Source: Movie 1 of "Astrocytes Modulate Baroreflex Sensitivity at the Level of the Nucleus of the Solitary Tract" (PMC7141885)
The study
The authors ask whether astrocytes of the nucleus of the solitary tract (NTS), the brainstem area that receives sensory input from the heart and blood vessels, take part in processing vagal input and in the baroreflex, using calcium imaging, drugs and viral gene transfer in rats.

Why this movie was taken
It is the control recording, without receptor blockers, for imaging in a living male Sprague-Dawley rat under α-chloralose anaesthesia, artificially ventilated, with neuromuscular blockade and blood pressure clamped by drugs to limit movement and focus drift. About 4 weeks earlier a virus was injected on both sides to express the calcium sensor GCaMP6f in astrocytes (GFAP promoter; brighter when calcium rises). The exposed dorsal brainstem surface is viewed through a low-power fluorescence microscope and camera. The central end of one vagus nerve is stimulated electrically (5 s, 5 Hz, 0.8 mA, 10 ms pulses). Single greyscale panel; any colour is probably a false-colour overlay of GCaMP6 fluorescence, but no colour key is given. Label 4V: fourth ventricle, with a dashed outline. No clock, scale bar or stimulus mark is seen in the first and last frames.

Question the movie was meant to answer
Does the astrocyte calcium signal change around vagus nerve stimulation and, if so, where and with what time course?

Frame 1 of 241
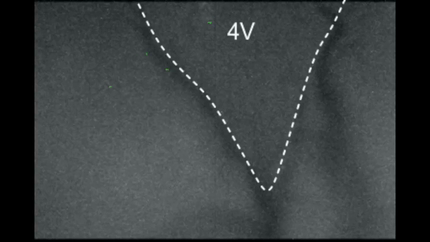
The astrocytes of the dorsal brainstem are at rest: calcium is low and steady enough that the false-colour overlay, probably marking GCaMP6f increases, picks out only a few isolated specks. One lies over the fluid-filled fourth ventricle, so these are more likely noise than cell activity. The ventricle narrows to its caudal tip, and the NTS should lie in the tissue flanking that tip on both sides. The diffuse glow there probably combines resting sensor fluorescence with tissue background, and the dark bands beside the ventricle are probably blood vessels or folds. At this magnification no single astrocyte is resolved, so any signal will be a population average.

Vagal sensory neurons, with cell bodies in the nodose ganglion, carry signals from the heart, vessels, lungs and gut into the NTS, where their terminals release mainly glutamate onto second-order neurons. Astrocyte processes wrap these synapses, and in other work transmitters such as glutamate and ATP raise their calcium, through store release or entry across the membrane. Stimulating the central end of one vagus will test whether this happens in the living animal. Because each vagus projects mostly to its own side, a synaptically driven response should be strongest in one NTS, though some fibres cross near the midline.

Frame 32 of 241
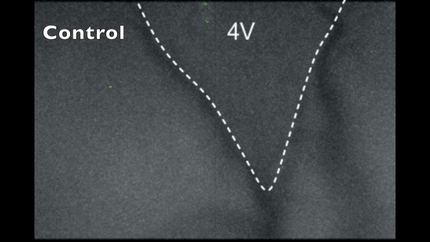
The NTS astrocytes stay at baseline through this interval: no patch of tissue on either side of the ventricle's caudal tip shows a rise in the GCaMP6f overlay. Nothing marks the stimulus, so this is probably the pre-stimulus period, though a slow response that has not yet become visible cannot be ruled out.

The few overlay specks do not behave like calcium events. One in the lateral tissue holds the same place almost throughout, as a fixed bright pixel would, while those over the ventricle, along its edge and near its caudal tip come and go singly without spreading. This supports the earlier reading of noise. Scattered spontaneous transients in single astrocytes could still occur, as in other preparations, but would be averaged away at this magnification. What the quiet does show is that no large, synchronous calcium wave arises here without an evident trigger. The grey tissue picture repeats down to its fine grain, so it is probably a fixed reference image, and its still outlines cannot be used to exclude tissue movement.

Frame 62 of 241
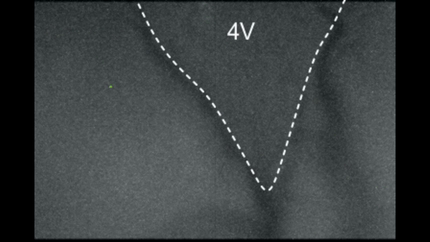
The NTS astrocytes remain at baseline, with no patch of raised GCaMP6f signal forming on either side of the ventricle's caudal tip. The same lateral speck persists and a few others flicker singly, so the noise reading stands. Nothing yet shows that the vagus has been stimulated.

This quiet does not mean the NTS lacks input. In a ventilated animal with a beating heart, lung stretch receptors and arterial baroreceptors normally keep sending signals here through the vagus and glossopharyngeal nerves. Such ongoing traffic probably releases transmitter at scattered synapses, too little or too unsynchronised to raise calcium across the astrocyte population. Any steady effect would also be hidden within the resting fluorescence. A synchronous volley from the stimulated vagus would be a much stronger test, and the stable baseline should make even a modest response stand out.

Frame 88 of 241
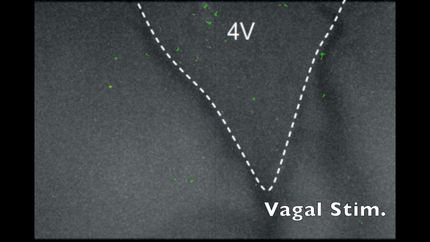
Vagal stimulation is now marked, but the NTS astrocytes have not yet produced a coherent calcium rise. The GCaMP6f overlay shows more specks, mostly over the ventricle and its margins, with only a few in the flanking tissue. They are scattered on both sides and change place instead of growing into a patch. Some appeared before the stimulus label began to fade in, so they are probably noise near the display threshold or a slight overall brightening, although weak early activity is possible. One refinement to the first note: brainstem tissue forms the ventricle floor, so signal there is not automatically non-cellular.

The 10 ms pulses should recruit unmyelinated as well as myelinated vagal afferents, whose volleys reach the NTS within a fraction of a second. A lagging astrocyte response would therefore point to slower steps after transmitter release. In other astrocytes, receptor-driven release from internal stores can take seconds, whereas entry through ion channels can begin sooner.

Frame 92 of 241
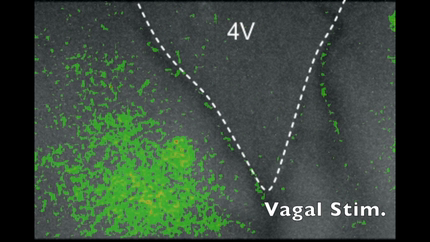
The NTS astrocytes have now responded to vagal input with a strong, largely one-sided calcium rise. GCaMP6f signal first appears at many separate points in the tissue beside the ventricle's caudal tip, then fills in within a few frames, with the highest levels in a compact medial patch and a broader area caudolateral to it. Near-simultaneous onset at many sites favours parallel activation by vagal terminals over a wave spreading from one starting cell, although cell-to-cell signalling could help recruit the sparser surround, where scattered light may also contribute.

The ventricle stays nearly unchanged, which argues against overall brightening. On the other side, signal is mostly confined to a dark band's edge and the field margin, so slight movement may explain it. This asymmetry fits mainly ipsilateral vagal projections, but the stimulated side is not marked and unequal sensor expression could contribute. The trigger is not identified here. In brainstem slices, solitary tract stimulation raises astrocyte calcium through glutamate acting on AMPA receptors (PMC7378570). In this study's companion recording, ketanserin, a blocker of serotonin 5-HT2 receptors, leaves a much weaker response, so serotonin probably contributes strongly in the living animal.

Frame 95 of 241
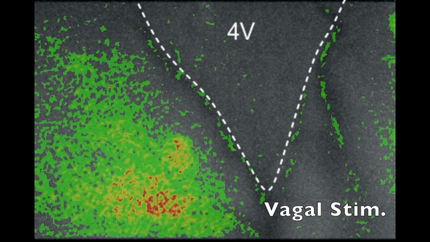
The NTS astrocytes are still raising their calcium, and the rise is steepest where it was already highest. The caudal core and the compact medial patch both reach the top of the GCaMP6f scale without moving, while the gaps between active points fill in and signal strengthens rostrolaterally. This fits continued drive onto the same astrocytes, probably as transmitter from repeated vagal volleys accumulates and calcium release from stores amplifies itself. Most of the wider area need not be a travelling wave: weaker responses, or scattered light, would also cross the display threshold later.

The strongest core lies near the level of the ventricle's caudal tip, where other work places dense cardiovascular and other visceral afferent endings. Stimulating the whole vagus cannot separate these inputs.

On the other side, signal grows slightly along the dark band and at the field margin. The band's edge still suggests movement, but a weak crossed response is possible. The ventricle remains almost quiet.

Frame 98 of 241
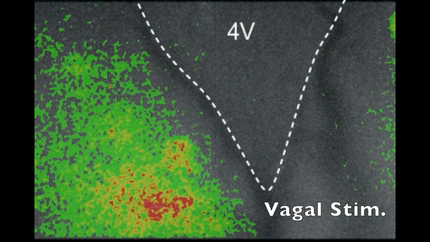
The NTS astrocytes of the responding side are still raising their calcium, most clearly in the caudal core. There, separate points at the top of the GCaMP6f scale merge into a nearly continuous patch that reaches further toward the midline, while the compact medial patch and a weaker rostrolateral focus gain slightly. The wider field does not expand and even thins at its rostral and medial fringes, so this is a strengthening of already active territory, not an advancing wave. Neighbouring astrocytes there probably share dense vagal input, with gap-junction coupling a possible contributor.

The signal along the opposite dark band and ventricle margins disappears while the core climbs. That supports slight tissue movement and weakens the case for a crossed response there; the far field margin remains ambiguous. The image holds unchanged, then updates in one step, so calcium was sampled more coarsely than the movie plays, and the earlier near-simultaneous onset is weaker evidence against a fast wave.

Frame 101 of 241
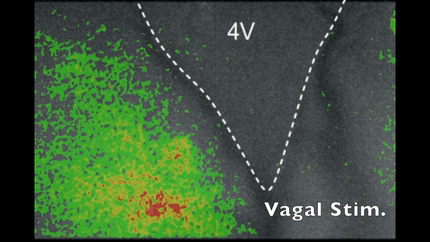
The NTS astrocytes have probably stopped raising their calcium and are near a peak, although the stimulus label is still on. The caudal core loses part of its area at the top of the GCaMP6f scale and the medial patch dims, both without moving, while the wider active territory keeps nearly the same extent. This all happens in one image update, so it could be a fluctuation at the peak instead of the start of recovery.

A levelling-off would mean that calcium removal by pumps into stores and out of the cell now matches or exceeds its supply. The drive may also be weakening: in brainstem slices, vagal afferent synapses release less glutamate during repeated firing. Receptor desensitisation or partly emptied stores could add to that.

The rostrolateral foci shift and soften without the active edge advancing, which again argues against a travelling wave. On the opposite side, the tissue between the dark band and the field margin shows only changing specks. A small patch at the far rostral margin persists, so a weak response cut off by the edge of the view, or an edge effect of movement, cannot be excluded there.

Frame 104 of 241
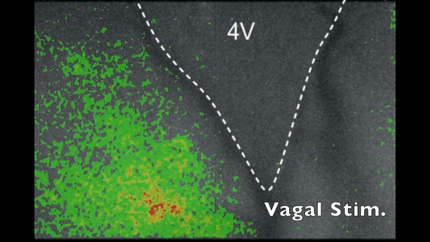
The NTS astrocytes are now lowering their calcium across the responding side, so the dip in the last note was probably the start of recovery and not a fluctuation at the peak. The caudal core shrinks in place, the medial patch loses its highest levels, and the rostrolateral territory breaks into separate islands. Because the sites fade together, with the weaker ones dropping below the display threshold first, each astrocyte group is probably clearing its own calcium; no active front moves away from the core.

Clearance now exceeds supply, probably through SERCA pumps refilling the stores and through export across the plasma membrane, while astrocyte transporters remove glutamate. The label is still on, which would suggest fading drive or receptor desensitisation during stimulation, but it may outlast the actual 5 s train.

The lateral speck stays bright while its surroundings fade, supporting a fixed pixel. Signal at the opposite field margin also thins, so a small shared brightness change or a weak crossed response remains possible there.

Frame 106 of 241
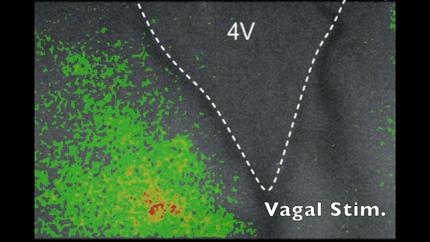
The NTS astrocytes show no visible change over this interval. The GCaMP6f pattern, from the caudal core down to single islands and specks, repeats exactly, so this is almost certainly one calcium sample held on screen. It should not be read as a plateau in which calcium supply balances removal, and it neither supports nor weakens the recovery inferred in the last note, which still rests on only two image updates.

The held sample does show that calcium remains well above baseline on the responding side, with its highest levels still in the caudal core. Recovery is therefore only partial, and the next update should show whether the astrocytes keep clearing calcium or rise again while the stimulus label is still on.

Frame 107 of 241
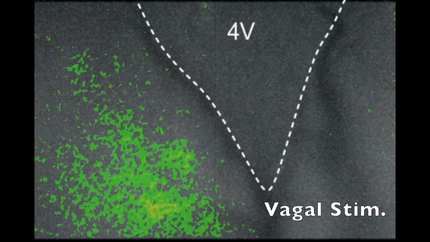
The NTS astrocytes are clearly clearing calcium now: a third successive downward update makes recovery far more likely than fluctuation. The caudal core loses all of its top-of-scale GCaMP6f signal yet remains the highest point, while the lateral and rostral territory breaks into islands. The medial patch and a small rostrolateral focus persist at their original sites, so the response is shrinking back onto the places where it was strongest. That is expected if astrocytes throughout the field lower calcium together and the weaker ones cross the display threshold first; it does not require faster clearance at the edges.

GCaMP6f itself loses signal within a fraction of a second in other cells, so a decline spread over several updates probably reflects calcium handling and waning drive more than sensor lag. The signal at the opposite field margin almost vanishes in the same update. It has risen and fallen roughly with the responding side while the ventricle stayed quiet, so overall brightness does not explain it. A weak response or scattered light cut off by the field edge remains possible, as does movement at that edge.

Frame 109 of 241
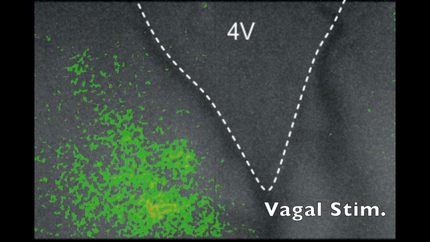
The NTS astrocytes show no visible change over this interval. The GCaMP6f pattern repeats down to its single islands, so this is again almost certainly one calcium sample held on screen. It is not evidence that calcium clearance has paused, and the recovery still rests on three downward updates.

The held sample does show how partial that recovery is. Astrocytes around the caudal core and the medial patch remain well above baseline, and the core still holds a compact area at intermediate levels, with none left at the top of the scale. Calcium that stays raised while falling probably reflects continued, weakening supply from stores or entry working against the pumps, though residual transmitter could also contribute. With the stimulus label still on, these frames cannot separate waning drive during the train from recovery after it.

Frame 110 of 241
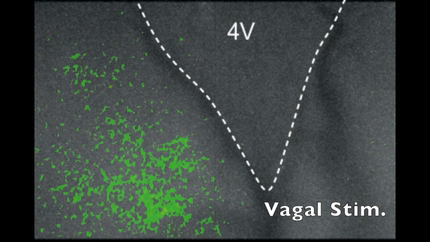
The NTS astrocytes keep clearing calcium, now over a fourth successive downward update. The caudal core keeps only a trace of higher GCaMP6f signal but remains the most continuous active patch. The medial patch falls to the low end of the scale, and gaps open between the two, so the territory that merged during the rise is separating again into its original foci. This fits astrocyte groups that each follow their own local input and recover in place, with no front moving outward.

The fall is slower than the rise: four updates carried calcium from baseline to peak, yet after four downward ones the core is still raised over more than half of its area. Such asymmetry is common where store release or entry is fast and pumping is slower, although lingering transmitter or continuing vagal drive could also stretch the decline. The opposite side now shows only isolated specks.

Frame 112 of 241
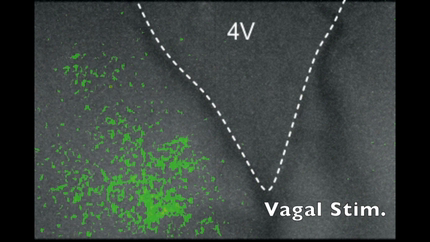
The NTS astrocytes show no visible change over this interval. The GCaMP6f pattern repeats down to its smallest islands, so this is almost certainly the same calcium sample held on screen, and the recovery still rests on four downward updates.

The held sample does show where raised calcium remains. A small rostrolateral group of active points stands apart from the caudal field, with a nearly quiet strip of tissue between them. In rats the two NTS columns diverge laterally as they run rostrally from near the ventricle's caudal tip, so this group may be astrocytes further along the same column, or beside it, that receive a sparser share of vagal endings. Separate inputs would explain the gap more simply than calcium spreading from cell to cell out of the core, but uneven sensor expression or overlying vessels could also leave such a gap.

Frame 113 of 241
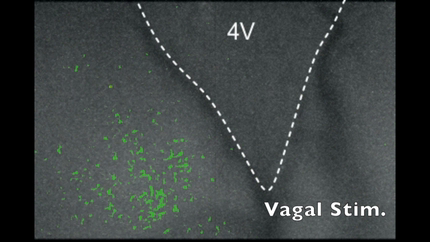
The NTS astrocytes drop to a much lower calcium level in this fifth downward update, and most of the responding population is now near baseline. The caudal core loses its last intermediate GCaMP6f signal and breaks into small clusters, the medial patch is reduced to scattered points, and the rostrolateral group almost vanishes apart from the fixed bright pixel. Its early loss fits a weaker response there, as expected if fewer vagal endings reach it.

The area collapses abruptly, but pumping need not have sped up: most sites were already at the low end of the scale, so a modest further fall would take many below the display threshold together. What survives still clusters in the core and medial patch, so calcium is last to clear where it rose highest. With no front moving outward and the opposite side quiet, local recovery remains the simplest explanation. The label is still on, so the train's end cannot be timed.

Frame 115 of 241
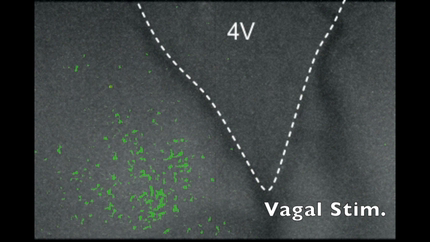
The NTS astrocytes show no visible change over this interval. The GCaMP6f pattern repeats down to its smallest points, so this is almost certainly one calcium sample held on screen, and the recovery still rests on five downward updates.

The held sample shows that recovery is not complete. Active points remain far denser in the caudal core and medial patch than anywhere before stimulation, while the opposite side is almost empty, so some astrocytes on the responding side still hold calcium above rest. The last note's "near baseline" was too strong for the rest of the population: a site that drops out of the overlay has only fallen below the display threshold, and its calcium could still be modestly raised. A small residual elevation would fit slow final clearance by pumps or a little remaining store release or entry, which this sample cannot separate.

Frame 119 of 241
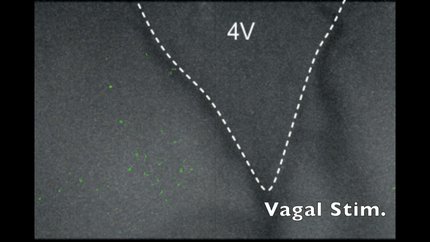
The NTS astrocytes bring their calcium close to rest over two more downward updates. The first removes most of the remaining GCaMP6f signal, leaving a small cluster in the medial patch and short fragments in the caudal core; the second leaves only scattered points, still more numerous on the responding side than on the other. About seven downward updates have followed a rise of four, so calcium removal, probably by pumps into stores and out of the cell, has outlasted the rise and now nearly cancels it.

After the first update the caudal core and medial patch still hold more active points for their area than the tissue around them, which again fits calcium clearing last where it rose highest. After the second, the few points left are spread through the former active field without favouring either focus, too few to rank the sites. The response is thus a transient, with no sign of lasting elevation or delayed spread to the other side. The label remains on, so whether recovery began during the train is still open.

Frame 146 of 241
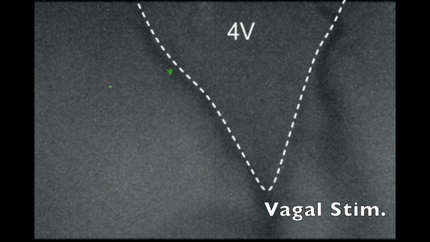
The NTS astrocytes finish clearing their calcium and then stay at rest. The last scattered GCaMP6f points over the caudal core and medial patch are almost gone early in the interval, and no second rise follows there or on the opposite side. The leftover elevation was therefore a slow tail, not a new sustained level. Repeated cycles of store release, seen in some other astrocytes, do not appear in this population average. A single transient suggests that the response follows a burst of vagal input and ends once transmitter is removed and pumps catch up. The overlay seems to show only increases, so a dip below the original baseline would be hidden.

A small patch at the ventricle's margin, rostral to the core, appears, vanishes and returns with a changing shape. It lies on a dark border, so slight movement is more likely than a delayed response, although local activity there cannot be excluded. The label still shows after full recovery, so it cannot be used to time the 5 s train.

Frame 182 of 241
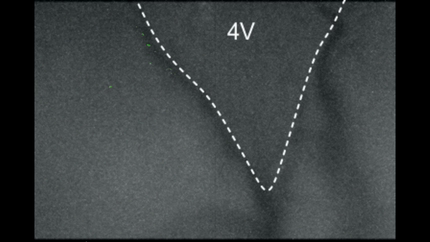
The NTS astrocytes stay at resting calcium, with no GCaMP6f rise in the former caudal core, the medial patch or the opposite side. The stimulus label fades out here without any off-response. If it marked the real train, the astrocytes would have recovered fully while vagal volleys continued, implying very strong loss of drive or receptor desensitisation. A label that outlasts the 5 s train is the simpler reading.

Low calcium suggests that supply and removal are back in balance, but it does not show whether the stores have refilled or the synapses have recovered; a second stimulus would test that.

Signal along the rostral ventricle margin keeps breaking up and reappearing at several points on the same dark border, then thins to specks. Its confinement to that edge strengthens the case for slight movement or a change in a surface vessel over a delayed astrocyte response, although local activity remains possible.

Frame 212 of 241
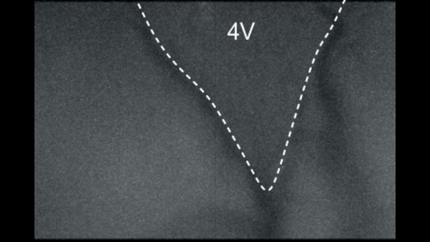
The NTS astrocytes stay at resting calcium: neither the former caudal core, the medial patch nor the opposite side shows a new GCaMP6f rise. With the vagal response long over, this continued quiet argues against a late second wave or a self-sustaining calcium cycle across the population, though small local events would be averaged away.

Signal along the rostral ventricle margin briefly strengthens again, forming short streaks and a compact spot, then thins and is gone by the end. It stays on the dark border and never enters the neighbouring tissue, so slight movement, perhaps driven by pulse or ventilation, or a change in a surface vessel still fits better than an astrocyte response. Its final disappearance should not be read as calcium recovery, because the long-lived lateral speck fades almost completely too; a small shared brightness drop or fading of the overlay could explain both. That fading also makes the earlier fixed-pixel reading of the speck less certain.

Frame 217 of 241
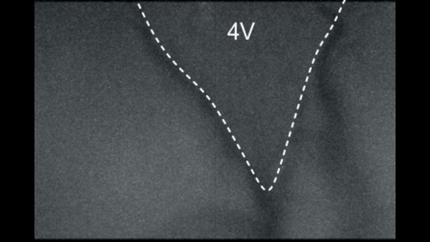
The NTS astrocytes show no visible change: the former caudal core, the medial patch and the opposite side all stay without any GCaMP6f rise. The last faint trace of the lateral speck also goes, leaving the overlay essentially empty. A single point fading on its own says nothing about calcium in the astrocyte population, and may reflect overlay fading or a sample close to the display threshold.

The empty overlay fits astrocytes that remain at rest after one transient, but it cannot exclude small or local activity below threshold. The grey tissue image still repeats the same fine grain, as a fixed reference picture would, so only the overlay reports the astrocytes here, and any fall below the original baseline would go unseen.

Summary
Vagal sensory fibres enter the NTS, where astrocyte processes wrap their synapses. GCaMP6f shows these astrocytes at resting calcium through frame 88. At frame 89, about four image updates after the stimulus label begins to fade in, calcium starts to rise at many sites on one side of the ventricle's caudal tip, and is strong by frame 92. It intensifies in a caudal core and a compact medial patch (frame 95), peaks near frame 98, and declines in place (frames 101–119) until only scattered points remain. No second rise follows; by frame 217 the overlay is empty, and later only isolated points flicker on the ventricle's border.

The fixed foci, with no front seen moving outward, fit parallel drive by vagal terminals, followed by local calcium removal by pumps. The rise takes four image updates and the fall about eight, consistent with fast supply and slower clearance plus waning drive. Coarse sampling, one update every three frames, means a fast wave at onset cannot be excluded. Times are frame numbers; real seconds are unknown.

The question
Yes: astrocyte calcium rises transiently around vagal stimulation. The quiet of frames 1–88, the response at 89–98 and the recovery at 101–119 show this clearly for one trial. The response is overwhelmingly one-sided, strongest in the caudal core and medial patch, with a weaker rostrolateral extension. On the other side, only a strip at the field margin rises and falls with it (frames 92–104); this may be a weak response cut off by the view or an edge effect, so no convincing crossed response appears.

The time course is answered only partly. Its order is clear, but there is no clock. The label fades in and out at the same frames in the study's ketanserin recording, so it is probably an added caption and cannot time latency, duration or the train's end. The stimulated side is unmarked, so the response is only probably ipsilateral. Without blockers, this control recording alone cannot identify the transmitter or receptor.

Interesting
First, the caudal core, medial patch and rostrolateral group keep their places as they emerge and fade. They may be astrocyte territories receiving different vagal inputs, though uneven sensor expression could produce them. Moderate confidence. Stimulating the aortic depressor nerve, and gastric or pulmonary vagal branches, separately and mapping expression afterwards would test this.

Second, the active field reaches far laterally (frame 95), probably beyond the NTS, while a strip beside the ventricle stays nearly quiet. This could mean astrocyte coupling or wider vagal input, or simply scattered light and a fold or vessel. Low confidence. Two-photon imaging, gap-junction blockade and histology could separate these.

Third, in the ketanserin recording the response begins at about the same frame but covers only about an eighth of the area at its peak, stays at the low end of the scale and is almost gone by frame 104. Serotonin acting on 5-HT2 receptors therefore probably supplies much of the drive, although slice work points to glutamate and AMPA receptors (PMC7378570). Some vagal sensory neurons are serotonergic, and the raphe also sends serotonin fibres here (PMC4625078). Moderate confidence: this is one later trial with a systemic drug, the display threshold exaggerates the loss, and blood-borne drug could act on neurons or at other receptors. Repeat stimulation with vehicle, local blockers, serotonin-sensor imaging and astrocyte-specific receptor deletion would test it.

